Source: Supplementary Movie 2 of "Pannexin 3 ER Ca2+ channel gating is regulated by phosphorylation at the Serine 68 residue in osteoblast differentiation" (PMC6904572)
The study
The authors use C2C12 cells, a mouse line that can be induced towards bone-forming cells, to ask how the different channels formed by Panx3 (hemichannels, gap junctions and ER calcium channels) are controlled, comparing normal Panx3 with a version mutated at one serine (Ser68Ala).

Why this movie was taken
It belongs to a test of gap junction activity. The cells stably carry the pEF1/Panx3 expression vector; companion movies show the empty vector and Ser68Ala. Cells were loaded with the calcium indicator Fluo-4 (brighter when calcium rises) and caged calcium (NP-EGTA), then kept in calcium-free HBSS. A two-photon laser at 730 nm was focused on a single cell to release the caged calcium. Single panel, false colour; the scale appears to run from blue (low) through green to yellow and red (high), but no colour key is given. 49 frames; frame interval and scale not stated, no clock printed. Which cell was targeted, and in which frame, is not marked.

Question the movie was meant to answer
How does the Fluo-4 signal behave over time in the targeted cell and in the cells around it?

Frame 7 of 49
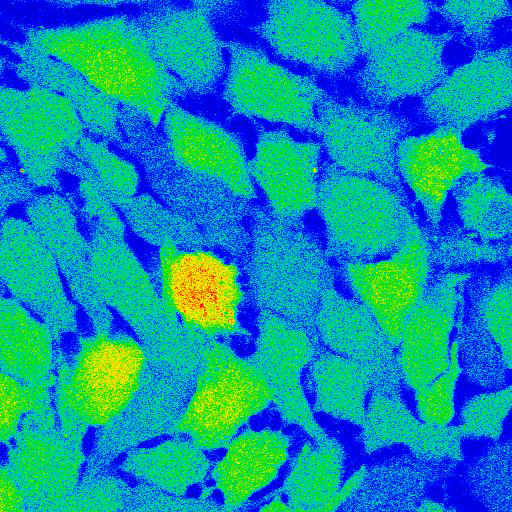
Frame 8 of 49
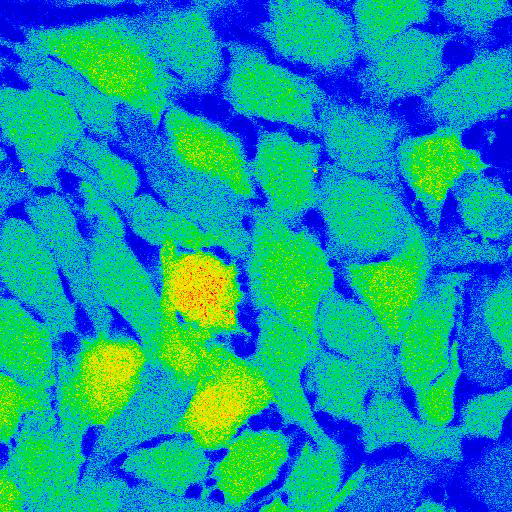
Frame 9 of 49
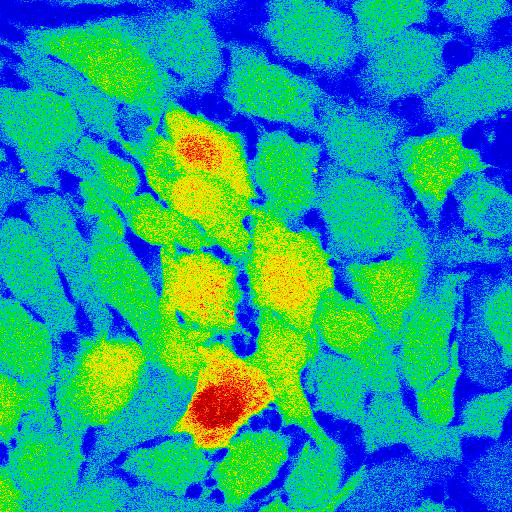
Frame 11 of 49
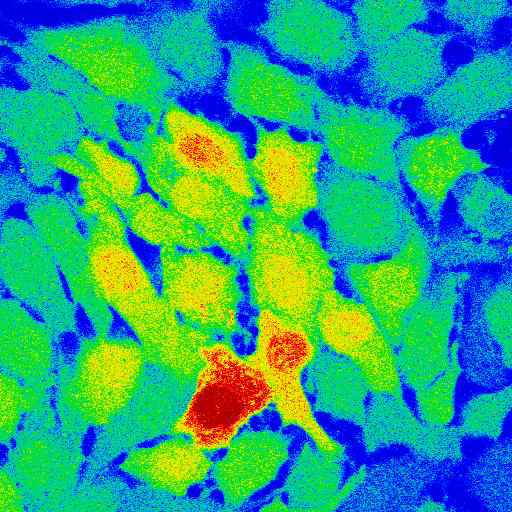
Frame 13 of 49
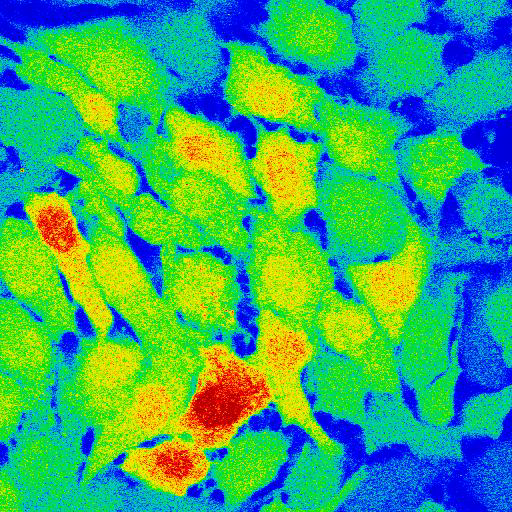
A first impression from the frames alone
Uncaging leaves long-lived bright grains, densest on the side the laser hit. The target looks even at rest. From frame 6 it develops grains that hold position to frame 49 while its cytosol clears. Most of them lie near or just below the small dark laser spot, and a weaker row follows the upper edge of the cell. Other responders with equal or larger rises show no comparable cluster, so high cytosolic calcium alone is a poor explanation. Possible explanations are mitochondria locked in a calcium-loaded state (mitochondria are known to take up calcium near strong sources), laser-altered organelles, or compartmentalised cage and dye uncaged in place. The clustering may only reflect where the target's non-nuclear cytoplasm lies.

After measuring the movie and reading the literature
Uncaged cell keeps bright calcium-dye threads after flash
In two of three movies, the one cell in which a laser released calcium kept fixed, thread-like bright structures to the end of the movie, and none of the neighbours that joined the calcium wave gained comparable ones; what the threads are was not tested.

What these movies cannot test comes first: there is no organelle marker, no blocker of mitochondrial calcium uptake and no laser-without-cage control. One of three uncaged cells does not show the effect.

When calcium is released by a laser in one Panx3-expressing cell, a wave runs through its neighbours. The first reader noticed that the targeted cell is left with bright grains. That is real. Averaging late frames turns the grains into a branching, thread-like network around the nucleus that keeps its position. By frame 49 grain pixels remain above their resting value (0.45 against 0.27) while the rest of the cell has fallen slightly below its own (0.18 against 0.22). None of 42 responder regions in the field gains even half as much; 14 of these peak at least as high on the colour scale, but only 3 match the target's time-integrated rise. So peak height alone does not explain the grains, while duration remains a possibility.

Two parts of the description change. A faint version of the pattern exists before the flash (r 0.17-0.34, shifted null at most 0.10). And grain density is roughly flat with distance from the laser out to 48 px; the one-sided look fits an off-centre nucleus.

The Ser68Ala target repeats it: threads surround the nucleus, far side included, and 0 of 21 responder regions gain half as much, though none matches the target's peak. There the pattern was already distinct at rest, one new bright spot sits almost at the focus, and the cell does not fully recover, so local laser injury and simple unmasking may contribute. The empty-vector target stays high and smooth; the paper's average trace returns to baseline, so this movie is a slow example and its absence is weak evidence.

The most economical explanation, at about even odds, is mitochondria carrying some Fluo-4 that gain calcium at the flash and release it slowly. Shape, spread and the pre-flash counterpart favour it; identity, calcium and cause are inferred. Cage trapped inside the organelle, or laser-altered organelles, remain live.

The paper neither reports nor plots this: Fig. 5C gives early stills and whole-cell traces, and the supplement only captions. The nearest opened work, PMC9604040, shows mitochondrial calcium outlasting the cytosol in neurons; PMC8818789 shows a resting mitochondrial dye pattern brightening in place. What is left as new is only the restriction to the uncaged cell, in 2 of 3 targets. It is a modest caution that an uncaged cell may differ from the cells it excites.

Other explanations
1. NP-EGTA AM trapped with Fluo-4 in the organelle and photolysed in place, 0.2. For: grains only in the illuminated cell. Against: no fall-off with distance up to about 100 px in Movie 3; beam path and dose not stated, so not excluded. Test needed: move the focus; mitochondria-free or free-acid cage.

2. Laser-altered organelles or photoproduct fluorescence, 0.2. For: a persistent bright spot about 5 px from the focus in Movie 3, and high grain fraction (25%) within 12 px there. Against: cell-wide, filamentous, prefigured at rest; in main non-grain signal falls 0.25 to 0.22 like other cells 0.31 to 0.29, no gross dye leak. In Movie 3 the target's non-grain signal instead stays up (0.264 to 0.273) while other cells fall (0.271 to 0.198), so that cell does not fully recover in 49 frames, which fits lasting load or injury. Test needed: same dose without cage.

3. Constant organelle dye unmasked by a dimming cytosol, 0.08. Against in main: grain px 0.45 at f49 vs 0.27 before. In Movie 3 the gain is smaller, 0.54 vs 0.41, and grain px were already distinct at rest, so unmasking may contribute more there.

4. Drift, compression or display artefact, 0.02: held position, split-frame replication.

Rejected: grain density follows the laser side.

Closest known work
Nearest: PMC9604040 (opened by keyword). Mitochondrial calcium in cultured neurons rises with or after cytosolic surges and decays slowly. Same: organelle signal outlasts cytosol. Differs: targeted sensor, spontaneous activity, no uncaging.

PMC8818789 (opened by keyword): a chemical dye (di-hydroRhod-2) gives a mitochondrial pattern already present at baseline whose distribution is unchanged while it brightens during stimulation, blocked by Ru-265. Same: fixed resting pattern brightening. Differs: cardiomyocytes, dye made to enter mitochondria, no laser; decay time constants there did not differ between mitochondria and cytosol, which does not support slow emptying as a general rule.

PMC2324058 (opened by keyword): femtosecond laser focus on single Fluo-3 cells triggers calcium signals and responses in others. Differs: no cage; no mitochondrial passage found.

Left as new: only the restriction to the uncaged cell, in 2 of 3 targets, versus wave recipients in the same field. Search was ten title/abstract queries in open papers.

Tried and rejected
Matplotlib jet lookup did not fit; hue inversion used. A bottom-edge texture gain proved to be a cell border and spindle process. In Movie 1 the grain threshold picked broad cell-edge brightness, not grains, and its automatic 'laser spot' is unreliable (no dark disc seen), so its distance figures are ignored. Movie 1's late second cell (0.56 f46, 1.18 f47; starts at one corner) has too few frames to test. Region segmentation splits some cells, so counts are regions.

